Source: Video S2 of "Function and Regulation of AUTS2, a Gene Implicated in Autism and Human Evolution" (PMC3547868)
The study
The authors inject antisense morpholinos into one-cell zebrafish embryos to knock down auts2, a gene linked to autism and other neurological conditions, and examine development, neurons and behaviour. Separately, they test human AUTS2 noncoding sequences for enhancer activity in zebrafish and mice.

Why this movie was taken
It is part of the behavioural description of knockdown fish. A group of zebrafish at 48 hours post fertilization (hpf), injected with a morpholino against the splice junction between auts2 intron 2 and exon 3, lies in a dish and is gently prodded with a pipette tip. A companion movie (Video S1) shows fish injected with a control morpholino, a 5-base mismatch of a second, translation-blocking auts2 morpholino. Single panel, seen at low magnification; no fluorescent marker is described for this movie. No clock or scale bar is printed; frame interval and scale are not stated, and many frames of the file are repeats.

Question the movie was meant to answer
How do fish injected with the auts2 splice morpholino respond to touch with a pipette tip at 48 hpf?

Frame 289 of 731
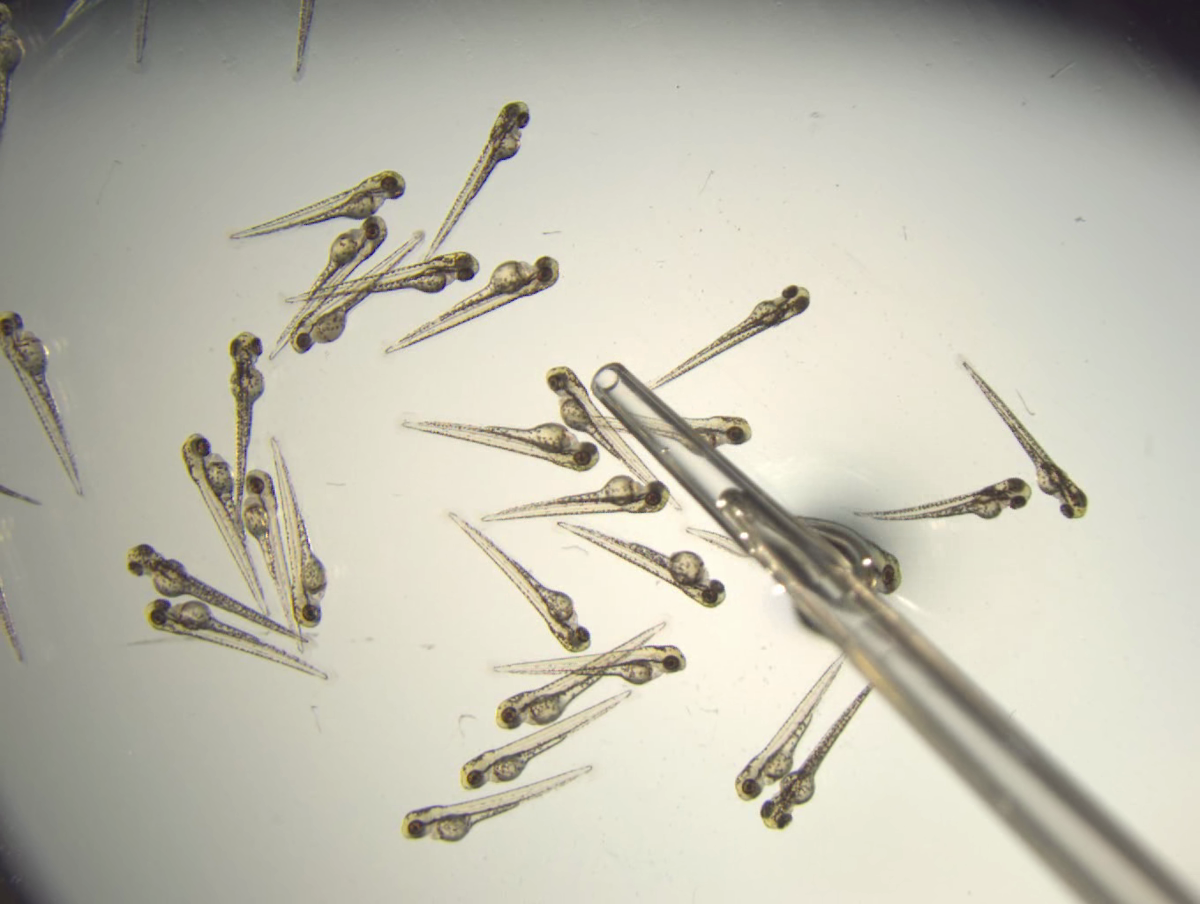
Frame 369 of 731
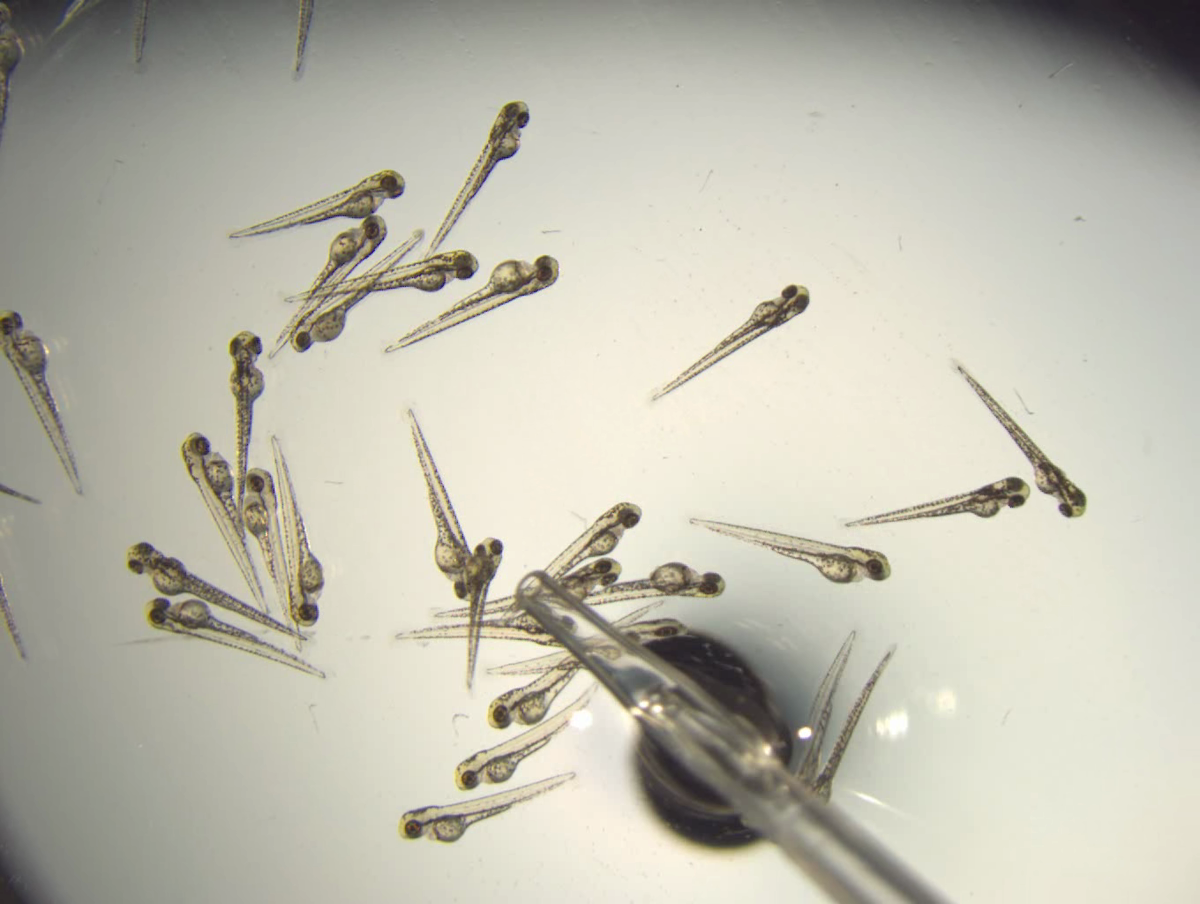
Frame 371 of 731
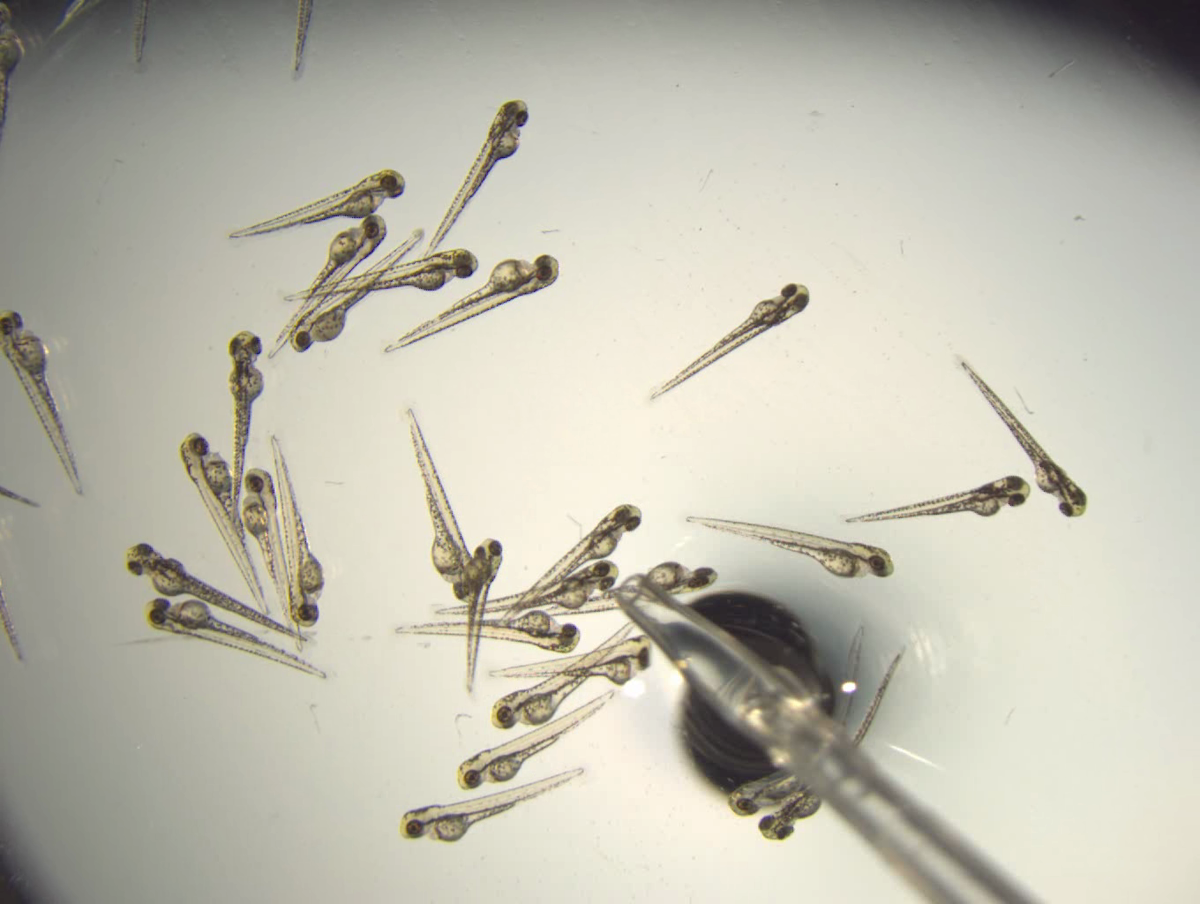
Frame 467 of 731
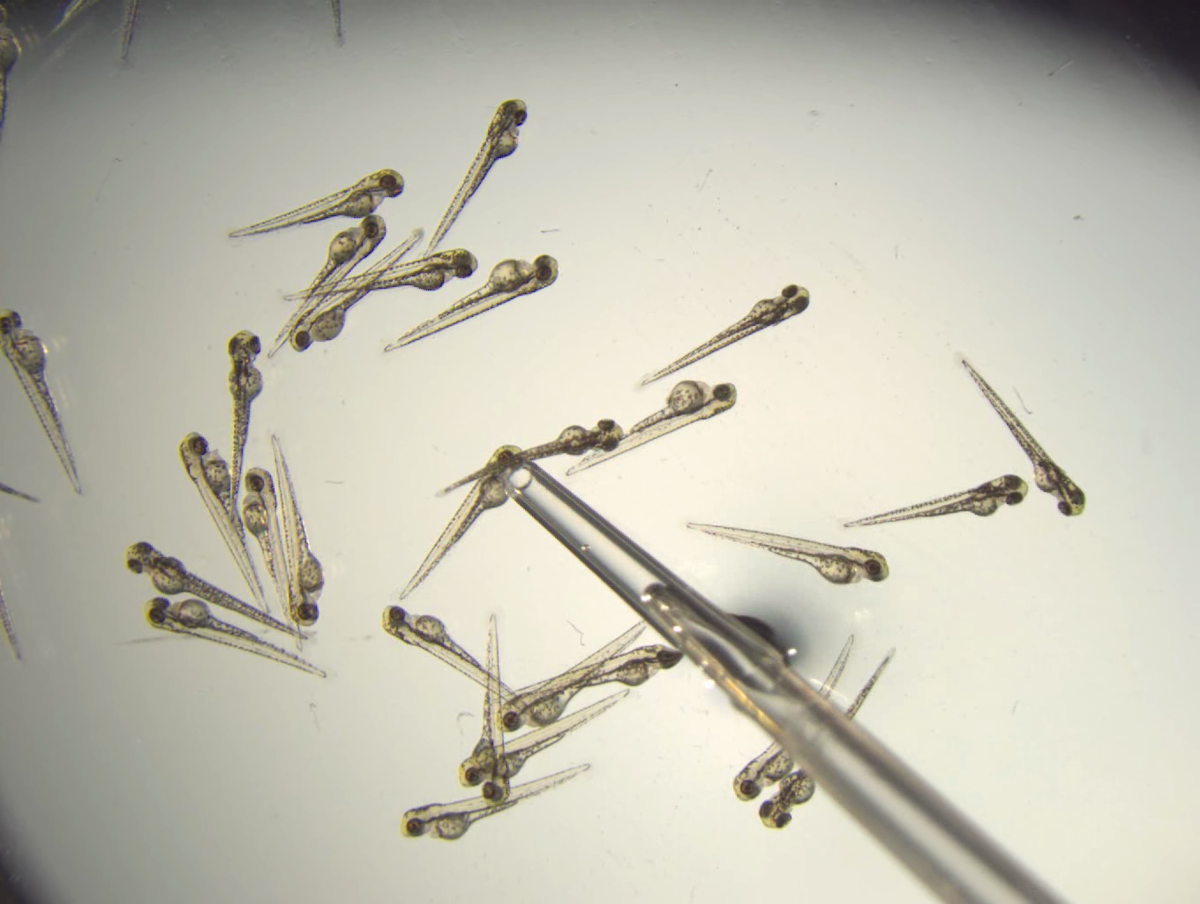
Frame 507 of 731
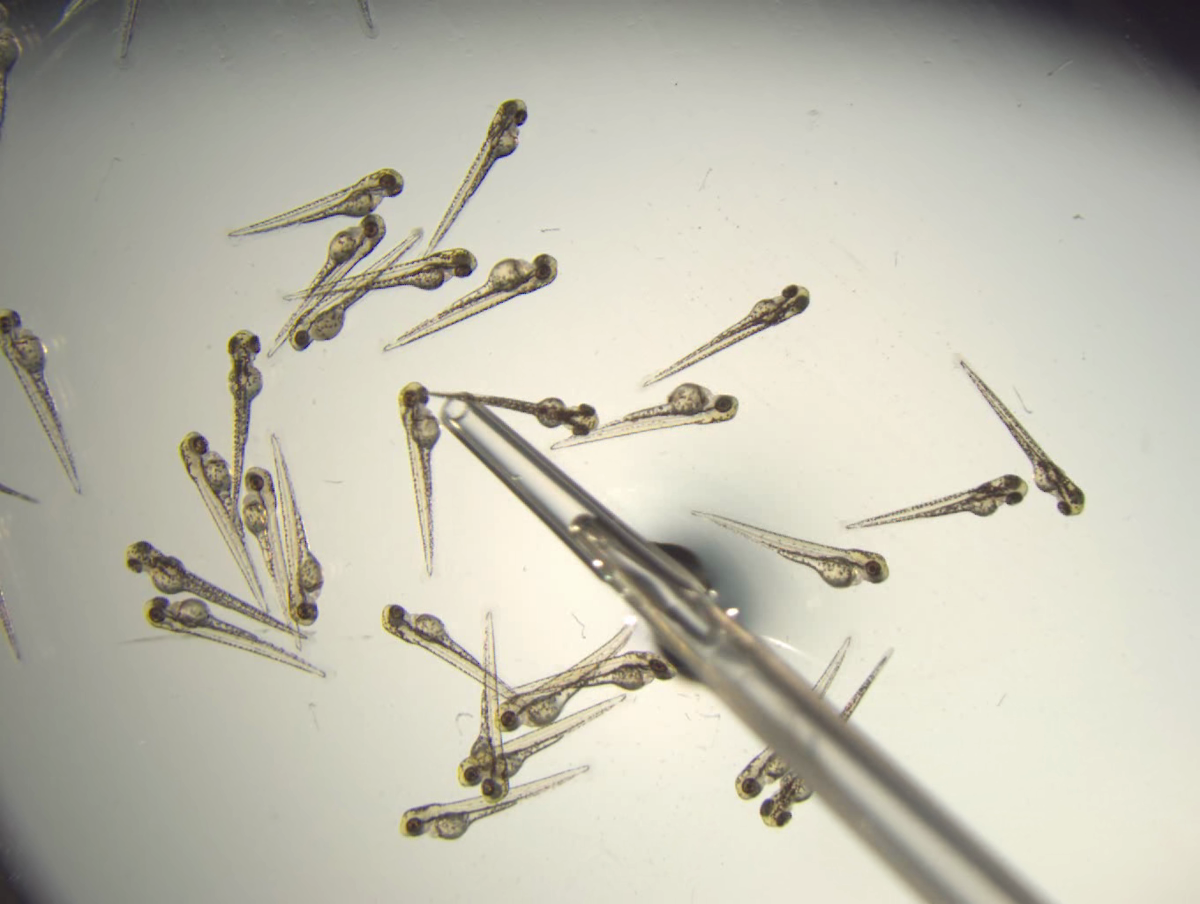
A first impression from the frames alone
First scatter starts in a fish remote from the pipette tip. Seen: with the tip at the head of one fish, the fish at the opposite end of the pile is the one that is blurred and turned (418), while the fish at the tip and those between have barely shifted. By 439 the pile has broken up and a curved swimmer lies among the distant upper group. Inference: force passed through touching bodies may have excited a more sensitive fish, whose movement then struck the others. Alternatives are a spontaneous bout, a delayed response to the earlier push, or water motion, although fish just outside the pile hardly moved.

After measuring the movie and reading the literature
Far fish in touching pile swims first
In one of one pile scatters whose order could be read in the knockdown movie, the first fish seen to turn lay at the far end from the pipette, about one body length away, but whether the push reached it through its neighbours was not tested.

What could not be tested comes first. Showing that a push was relayed through the pile needs fast film of touching and separated fish, and a spontaneous rate for recently handled fish. These files offer neither, and the one internal test went against the idea: the same fish was displaced in 8 of 8 earlier pushed intervals without a bout.

The event itself is real, once. The file is 92 distinct images repeated over 6-10 frames. By image 403 the tip is at the head of one fish at the right end of a pile. By 411 that fish has been shoved 9-17 px at the head, unbent, and its neighbour 5 px, while fish outside the pile have not moved. In the same image the fish at the far left, about 240 px from the tip, has spun about 180 degrees and is blurred. The touched fish and the rest are bent, blurred or displaced only in the next image, 419. The first mover swims away through a resting group that does not stir.

A chance bout in an undisturbed fish is unlikely: 0 in about 637 fish-intervals for seven fish. Six handled or displaced fish gave 0 in 141 intervals, but I chose them for having stayed put, and another handled fish did resume by itself at 691. A delayed bout therefore stays open, as does a twitch hidden between images.

I still slightly favour the push travelling along touching bodies. The touched fish presses on a neighbour whose tail lies at the upright pair, and the pair's partner shifted 2-3 px as the tip arrived. Against it, the mover itself shifted 1 px or less per axis before turning, pushes through contact at 91-187 gave nothing, and in the control the fish at the tip blurs first, 1 of 1. The second morphant scatter cannot be ordered. That the far fish is 'more sensitive' is unsupported, as it had ignored stronger pushes.

The paper reports reduced movement on prodding and plots no behaviour; Fig 2, S1, S2 and S3 show morphology and neurons. The nearest paper, on auts2a mutants, reports failed and delayed escapes of 3-552 ms in single older larvae, which would let a touched fish lag a neighbour. What is left as new is one instance of remote-first order in a touching pile. Its use is as a caution: prod separated fish.

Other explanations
1. Delayed or spontaneous bout after earlier handling, about 25%. For: it was dragged until about 363; another handled fish resumed at 691 with the tip away. Against: it was nearly still for 371-403, its turn coincides with the push, and 6 handled or displaced fish made 0 bouts in 141 intervals (selected for staying put).
2. The touched fish or another twitched inside the 403>411 gap and recovered, about 15%. For: coarse sampling of unstated duration; the control shows touched-first. Against: at 411 the touched fish is sharp, unbent and displaced in the push direction.
3. Water motion, about 7%. Against: fish outside moved 0-1 px; upper group still while a fish swam through. Flow need not displace fish, so not excluded.
4. Passive flip or encoding artefact, under 3%. Against: blur, 180 degree turn, then swimming over several distinct images.

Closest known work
Nearest: PMC8503961 (opened): auts2a mutant zebrafish escapes from a water jet fail or are delayed, 3-552 ms; it also states M-cells evoke escapes to touch from 2 dpf. Same: gene, unreliable evoked escape. Differs: single larvae, 6-8 dpf, mutant, no contact between fish.
PMC6449028 (opened): touch-evoked C-start habituates, 3-4 dpf. Differs: restrained single fish.
PMC4980675 (opened): Drosophila larvae change behaviour on collision. Differs: species, freeze/bend, no chain.
Left as new: one instance of remote-first order in a touching pile. Searches found no direct report, but cover only open titles and abstracts.

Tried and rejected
- Change-blob listing was dominated by pipette shadow; template matching used instead. Fish crossed by the pipette or shadow were left out.
- Control difference map 43>49 likewise; order read by eye from crops.
- Tip matches at 371-387 were weak (0.31-0.72), not used.
- Handled-fish baseline: 3 of 9 targets dropped (one featureless template, two lost matches); the other six are selected for rest, so this is weak evidence.
- Second ordered case sought at 603>611, 633-697, 67-187: none.
- First report called the relay 60% likely and 'partly supported'; lowered after counting the 8 of 8 earlier pushes without a bout.

